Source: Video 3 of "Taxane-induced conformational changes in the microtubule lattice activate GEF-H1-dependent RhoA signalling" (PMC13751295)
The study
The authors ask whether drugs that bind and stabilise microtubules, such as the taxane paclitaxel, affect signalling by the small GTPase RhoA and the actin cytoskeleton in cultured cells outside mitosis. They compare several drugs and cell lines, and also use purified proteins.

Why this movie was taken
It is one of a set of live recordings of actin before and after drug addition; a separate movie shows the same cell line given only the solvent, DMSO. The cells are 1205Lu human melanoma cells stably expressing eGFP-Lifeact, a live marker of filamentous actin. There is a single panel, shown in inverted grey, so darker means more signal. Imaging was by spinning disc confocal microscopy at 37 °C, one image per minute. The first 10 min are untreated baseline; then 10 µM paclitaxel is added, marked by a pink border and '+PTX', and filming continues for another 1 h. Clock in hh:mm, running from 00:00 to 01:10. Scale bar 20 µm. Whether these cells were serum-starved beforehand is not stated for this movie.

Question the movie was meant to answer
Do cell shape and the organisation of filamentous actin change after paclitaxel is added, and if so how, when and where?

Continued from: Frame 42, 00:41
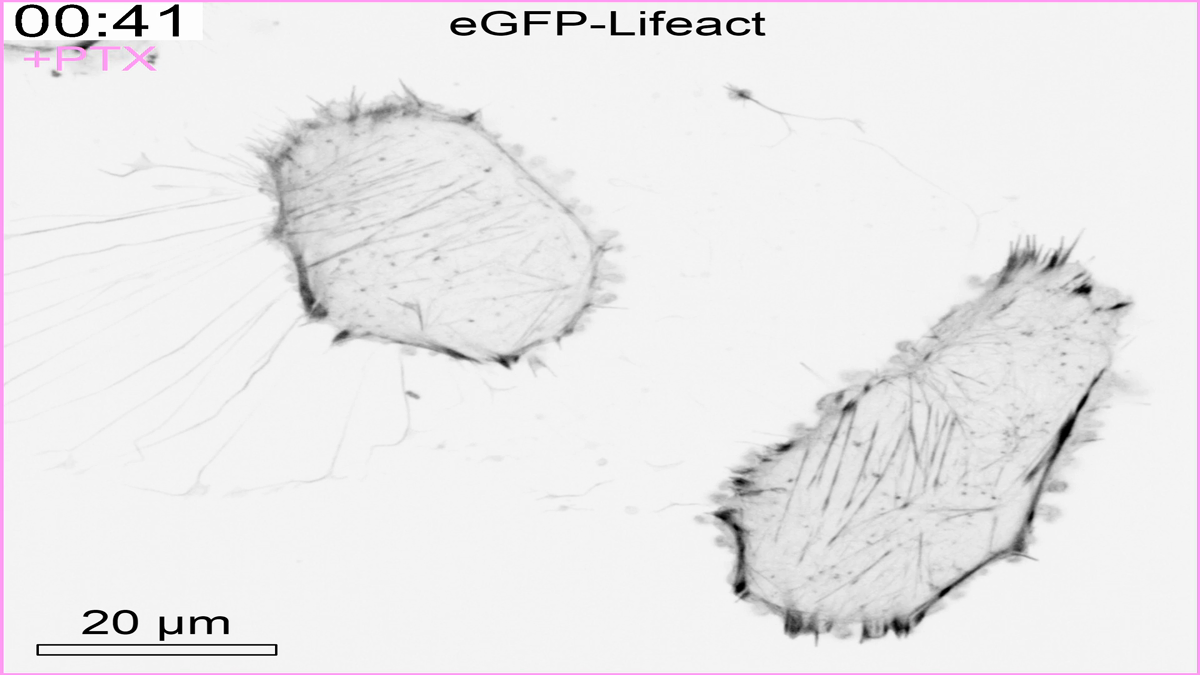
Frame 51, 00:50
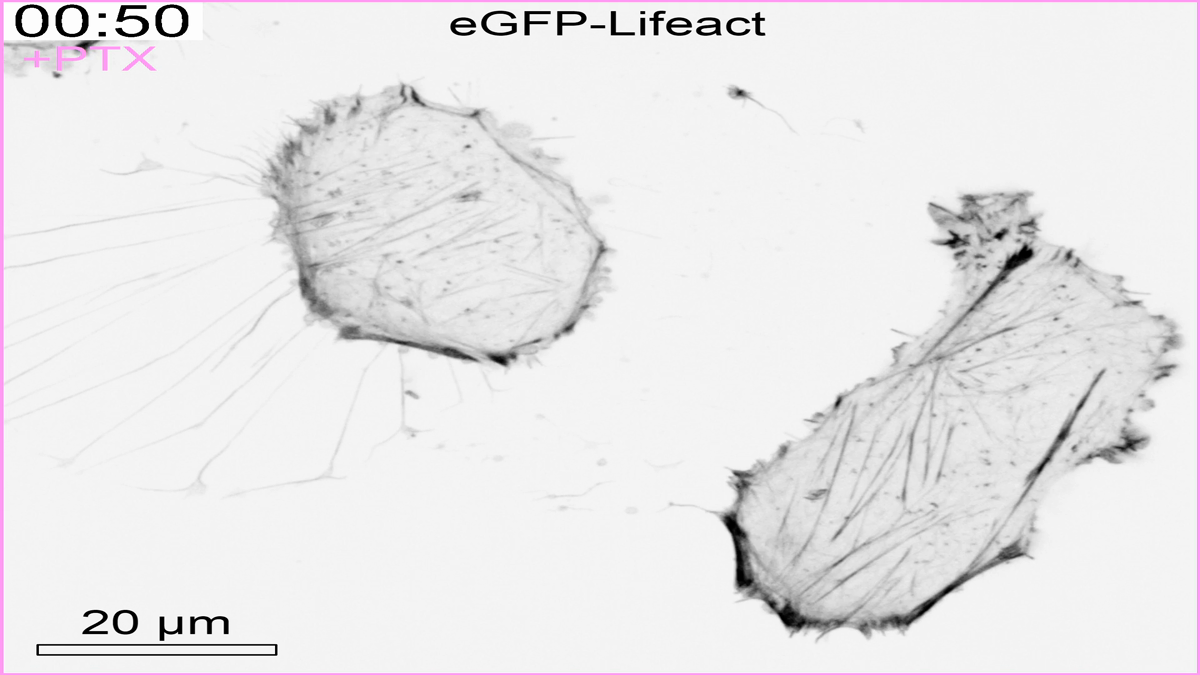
The right-hand cell is protruding again at its upper end and outer flank while its contractile bundles remain assembled. Its upper outer corner begins to creep outward by 00:46. From 00:47 a small tongue passes the dense bundles at the upper end, and by 00:50 it is a spiky fan about 8 µm wide, filled with short actin bundles. On the outer flank, blebs give way to ruffles and sheets that extend several micrometres past the thick marginal bundle, which now lies inside the cell. This probably reflects local Rac- and Arp2/3-driven assembly, with RhoA-dependent tension persisting behind it.

That tension is also being reorganised. Fibres at the pinched point sharpen into a star by 00:44, and a cable then links it to the upper end, straight and thick by 00:50. Long oblique fibres fill the lower lobe, whose radial bundles merge into a denser rim.

The left-hand cell barely changes; its fibres and some blebs persist, so the renewed protrusion is not synchronised between cells.

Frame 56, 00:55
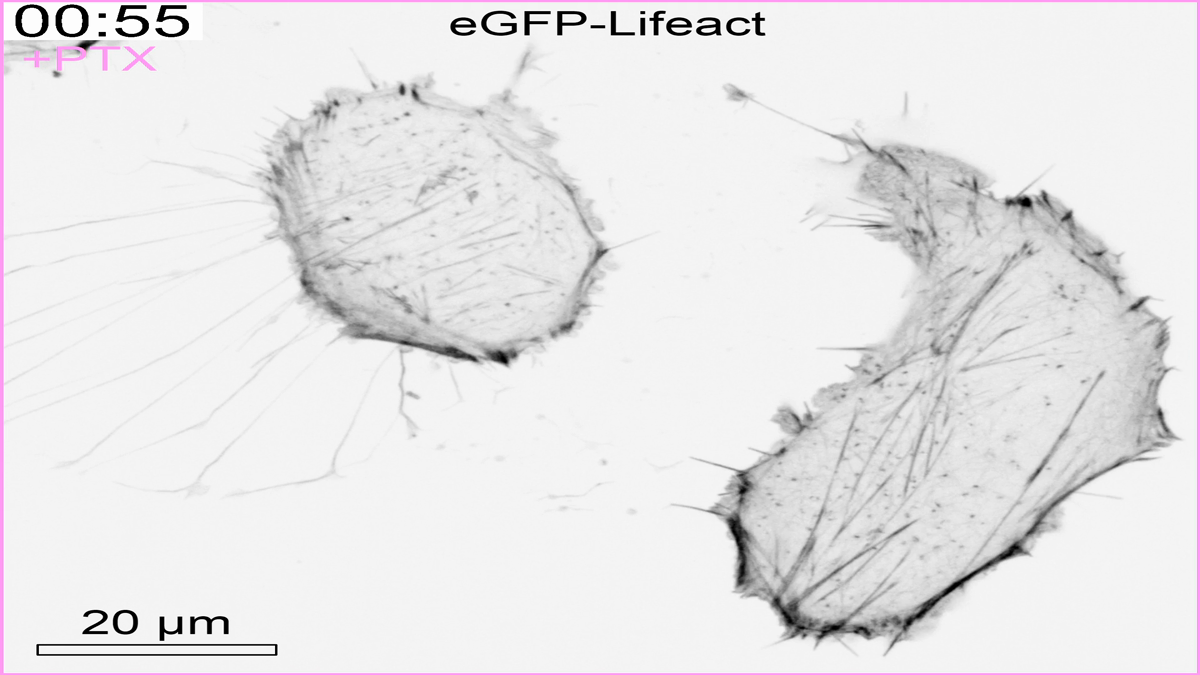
The right-hand cell is extending faster, and its upper fan has become a broad protrusion that reaches back over lost ground. Between 00:51 and 00:55 it gains about 6 µm both in height and sideways toward the neighbour. At 00:54 its tip meets a thin, kinked fibre that has trailed from the actin remnant of the 00:14 recoil since 00:16; by 00:55 this old retraction fibre is straight, so the cell is probably pulling on its own former attachment, which may serve as an anchor.

As the edge advances, older contractile bundles are left inside and relax or disassemble locally. The thick cable to the upper end frays and thins from 00:52 while nearby puncta stay sharp, which argues against focus, and the outer-flank bundle also slims. On that flank, a ruffle folds back over the cell at 00:52–00:53, then flattens into a margin curving inward between pointed corners. Tension is probably shifting to newer adhesions rather than disappearing, since the fibre star and lower-lobe bundles persist.

The left-hand cell now protrudes modestly, sending thin sheets and a spiky projection from its upper margin, while retaining its parallel fibres.

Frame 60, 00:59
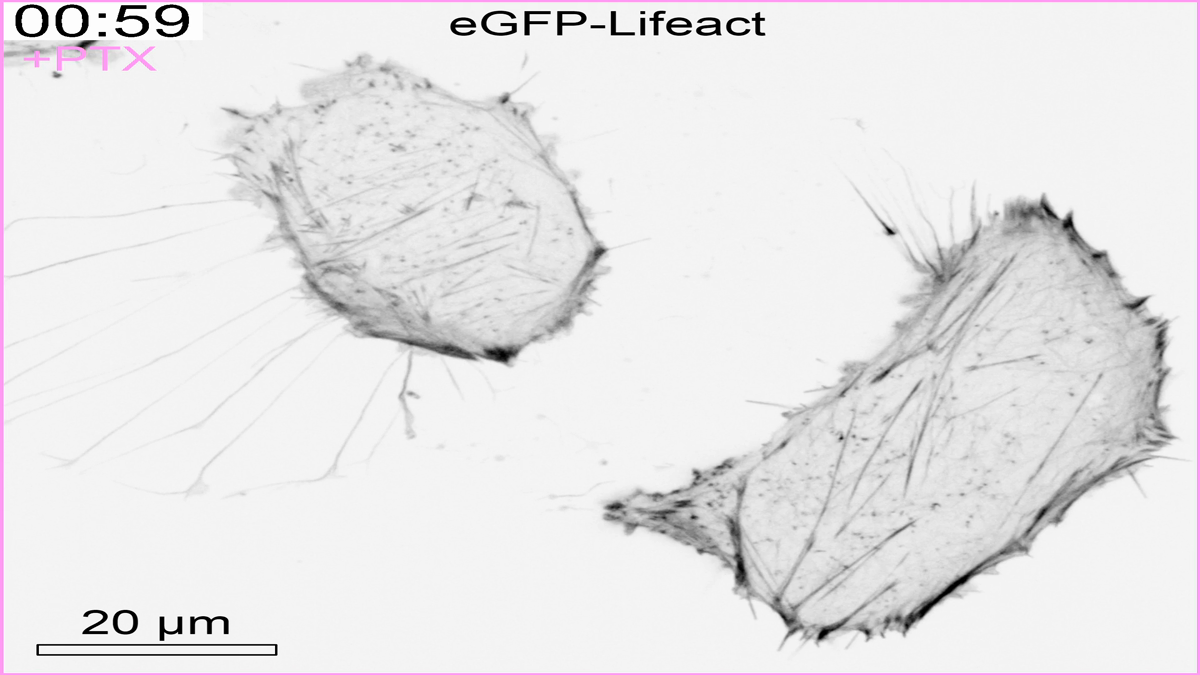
The right-hand cell is switching its main protrusion from one end to the other. The upper fan condenses by 00:57 into dense bundles, then collapses within about a minute, its tip retreating more than 10 µm and leaving a spray of retraction fibres. Bundling just before so fast a recoil fits myosin II tension overcoming young adhesions. The taut strand to the old actin remnant did not break first: the remnant narrows by 00:57, comes off the substrate and is dragged toward the cell through 00:59, so its adhesion gave way under the cell's pull.

The corner nearest the neighbour sends out a fan at 00:56, before that collapse, so the recoil did not trigger it, though the two ends may compete for actin, membrane or Rac activity. By 00:59 it is a tapered wedge about 10 µm long, dense with actin puncta and short bundles, while the old marginal bundle remains across its base. Interior fibres persist, so contractility and protrusion still coexist.

The left-hand cell is respreading too, extending sheets 2–4 µm along its upper margin and upper far corner. Behind them its parallel array becomes less orderly, with puncta and short rods among the remaining fibres.

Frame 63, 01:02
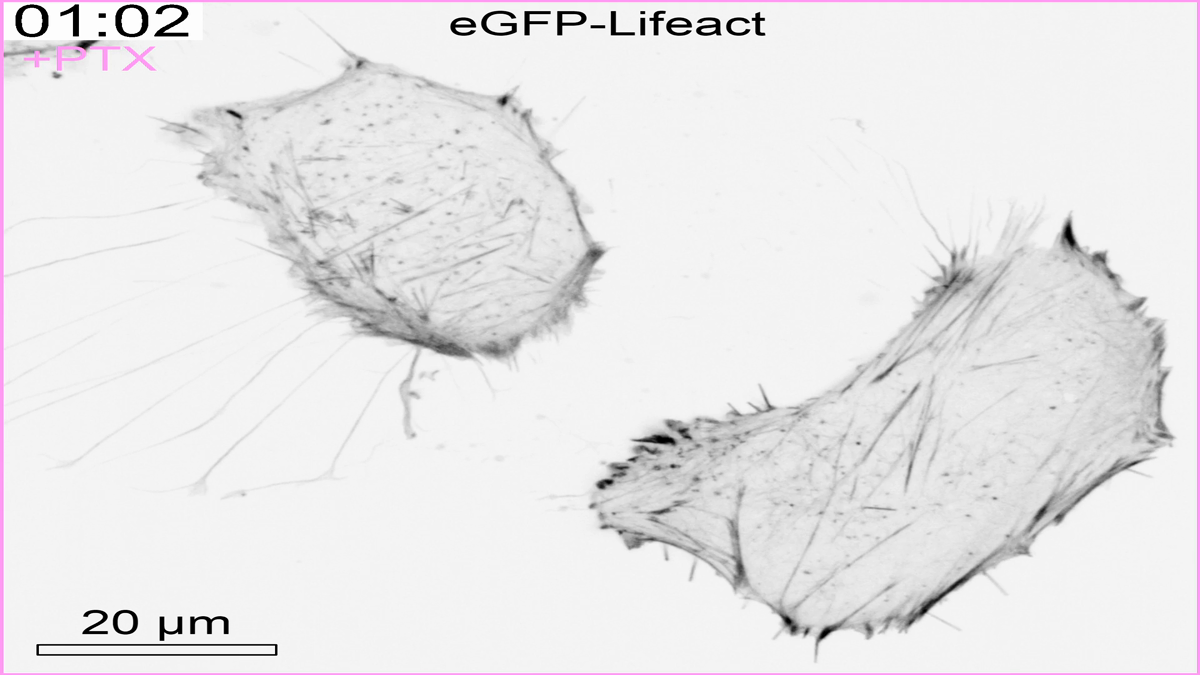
The right-hand cell is committing to its new front while its upper end keeps withdrawing. The wedge gains only about 1 µm at its tip but broadens along its upper side by roughly 6 µm. A thin ruffled sheet spreads there at 01:00, narrows within a minute, and by 01:02 has given way to short, dense bundles and spikes, probably as branched actin is bundled and engaged by new adhesions. The old marginal bundle now lies inside the cell and its upper part fades, so the lobe is joining the body. Meanwhile the upper edge recoils about 6 µm between two anchored corners, leaving retraction fibres. Long fibres converging there and a flank now curved inward fit myosin II tension along the front–rear axis.

The left-hand cell loses the sheets along its upper margin, which becomes taut arcs between pointed corners, while its upper far corner extends about 5 µm. Its parallel fibres now survive mainly in the half nearest the neighbour, with puncta and rods elsewhere, so part of the contractile array is being dismantled as that corner advances, although the taut margins show that tension has not ended.

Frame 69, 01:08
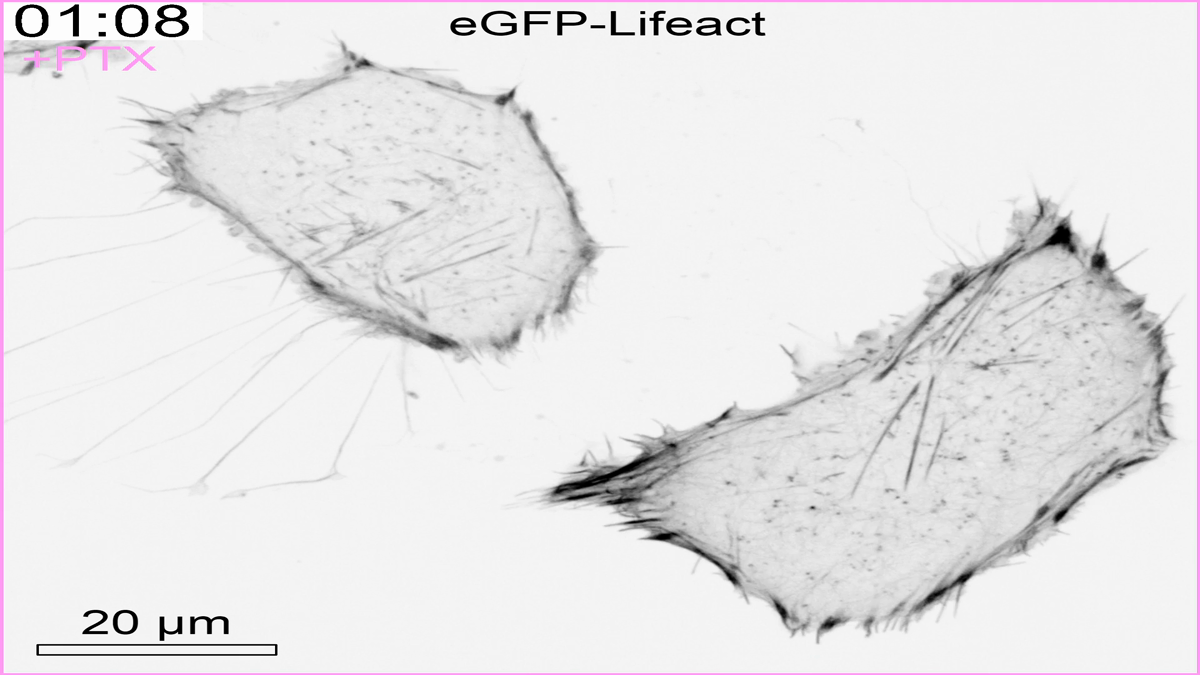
The right-hand cell completes another protrude-then-contract cycle. At 01:04 an actin-dense, ruffled outgrowth bursts from the wedge, carrying its tip about 8 µm forward by 01:05–01:06. Dense bundles then replace the ruffles and the tip retreats about 4 µm by 01:08. This fits branched-actin protrusion, probably Rac-driven, giving way to myosin II tension on young adhesions. As the wedge begins to retreat, the upper end starts a small spiky sheet of its own, from 01:06.

Actin is also shifting to the margins: the old bundle across the wedge's base and most long oblique fibres in the lower lobe disappear, while cables thicken along the wedge and lower flank. Nearby puncta stay sharp, so focus alone is unlikely to explain the loss. Short central bundles persist. Along the flank facing the neighbour, thin lobed sheets carrying puncta emerge past the cable, with only a few bleb-like bulges, so they read better as protrusion than as clear cortical blebbing.

The left-hand cell sends a ruffled outgrowth from its upper far corner at 01:03–01:05, then tightens its far side into a straight cable fringed by blebs. Taut cables in both cells show that contractility persists almost an hour after paclitaxel, though RhoA itself is unmeasured.

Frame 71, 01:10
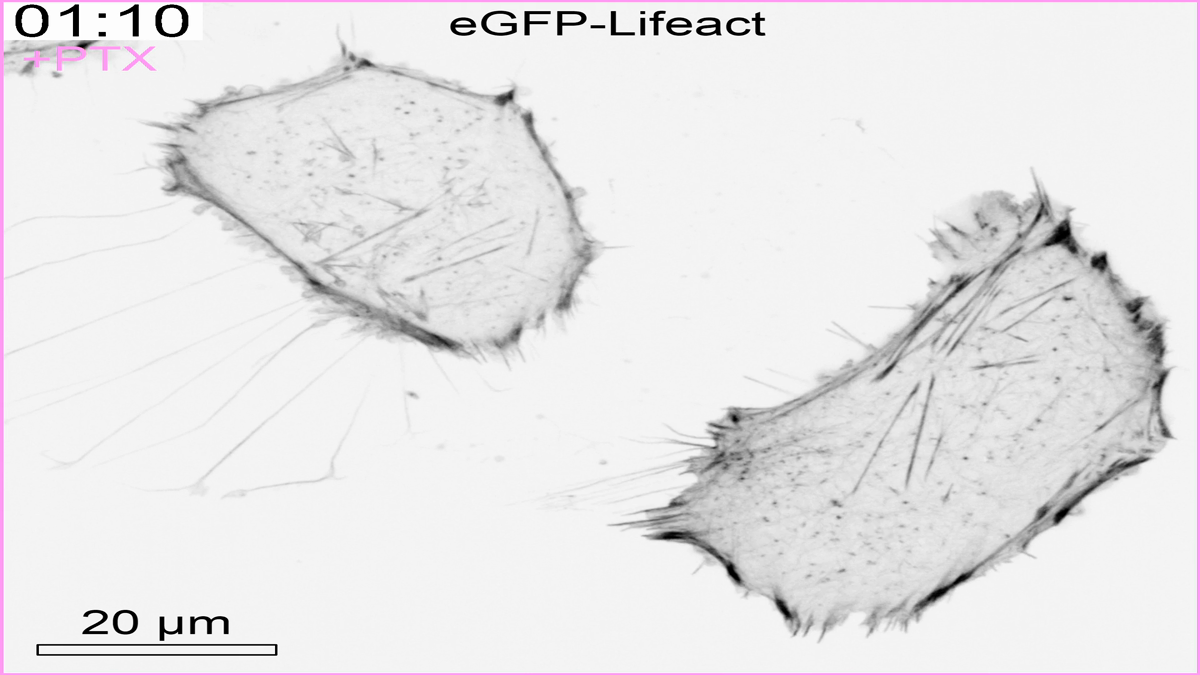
The right-hand cell's wedge fails as its upper fan did at 00:57, with dense bundling followed by sudden retreat. Between 01:08 and 01:09 its tip recoils about 10–12 µm, leaving retraction fibres reaching toward its former position, while the lower corner stays anchored by short bundles. Myosin II tension outpulling young adhesions remains the likeliest cause. By 01:10 a small spiky edge partly refills the notch, with actin puncta gathered behind it.

Within that last minute, the small spiky sheet beside the upper end swells into a ruffled fan about 8–9 µm wide. Its growth follows the recoil, but the sheet began earlier, while the wedge was only slowly retreating. Competition between the ends for actin, membrane or Rac activity remains possible, yet the recoil cannot be called its trigger. The central bundles persist, while the lobed sheets along the flank facing the neighbour shrink back.

The left-hand cell's upper far corner withdraws 1–2 µm, while its few remaining bundles and the blebs persist. The movie therefore ends with the right-hand cell at about two-thirds and the left-hand cell at about half of their visible spread area before recoil, both still remodelling, consistent with, but not proof of, raised RhoA signalling.

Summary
Cell shape here depends on actin assembly pushing the edge outward, myosin II tension pulling inward and adhesions resisting both; RhoA, through ROCK and formins, is known to favour tension and bundling. Before drug (00:00–00:10), both melanoma cells stayed spread. Small protrusions and puncta came and went, thick bundles were mostly marginal and long central fibres were few. After paclitaxel, interior puncta faded, then the right-hand cell tore free of its neighbour and lost about four-fifths of its area (00:13–00:14); the partly visible third cell lost its margin in the same minute. The left-hand cell contracted at 00:15–00:16, leaving retraction fibres, then gained blebs and parallel interior fibres by 00:21. The right-hand cell respread from about 00:20 and built fanned interior bundles by 00:32; blebs returned from about 00:34. From 00:46 its ends repeatedly protruded, condensed into bundles and retreated, with large recoils at 00:57–00:58 and 01:08–01:09. The left-hand cell respread partly after 00:53, while its parallel array thinned. At 01:10 the right-hand cell held about two-thirds and the left-hand cell about half of their visible earlier area, with strong marginal cables and some central bundles.

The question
Yes: shape and F-actin organisation both changed after paclitaxel. Compare 00:00 with 00:14 for the right-hand cell's collapse and loosened contact, and with 00:32 for the left-hand cell's contraction, blebs and both cells' interior fibres. Frames 00:59 and 01:10 show that bundling and remodelling persist despite partial respreading. Contraction began within about 3–6 minutes; distinct interior bundles followed later. In the separate solvent movie, cells of this line showed no collapse and their total area did not fall, which makes the addition itself an unlikely cause. Some of those cells carried fanned central bundles even before solvent, so such bundles alone are weaker evidence than the contraction and blebbing. Few cells, a small shift of the field at addition and varying focus limit the answer. The movie does not measure RhoA or myosin activity; in other cancer cells paclitaxel releases GEF-H1 and activates myosin II through RhoA (PMC13559774).

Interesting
1. Collapse preceded interior stress fibres. The left-hand cell contracted only after losing its neighbour, but the third cell, separated from the right-hand one, retracted as that one collapsed. Existing cortical tension may suffice, with junction loss at most helping. The order is clear; mechanical coupling is speculative. Test isolated and paired cells using traction microscopy, a RhoA sensor and ROCK inhibition.

2. The right-hand cell's ends alternated, yet neither recoil started the other end's protrusion: the wedge emerged before the upper fan collapsed, and a small upper sheet appeared as the wedge slowly retreated, before its recoil, then grew. They may compete for actin, membrane or Rac activity. Confidence is low from one cell. Test many cells with paired Rac and RhoA sensors, plus local Rac photoactivation.

3. The left-hand cell's retraction fibres persisted for about 50 minutes, with kinks and small triangular nodes that stayed in place. They probably mark lasting adhesions. Migrasomes form at tips and intersections of such fibres (PMC5674152), but these nodes look like pinned webs rather than round vesicles. The right-hand cell later pulled an old fibre taut and dragged its remnant off the substrate, so such attachments can still carry load. Test with integrin, vinculin and tetraspanin-4 markers, and by cutting fibres with a laser.

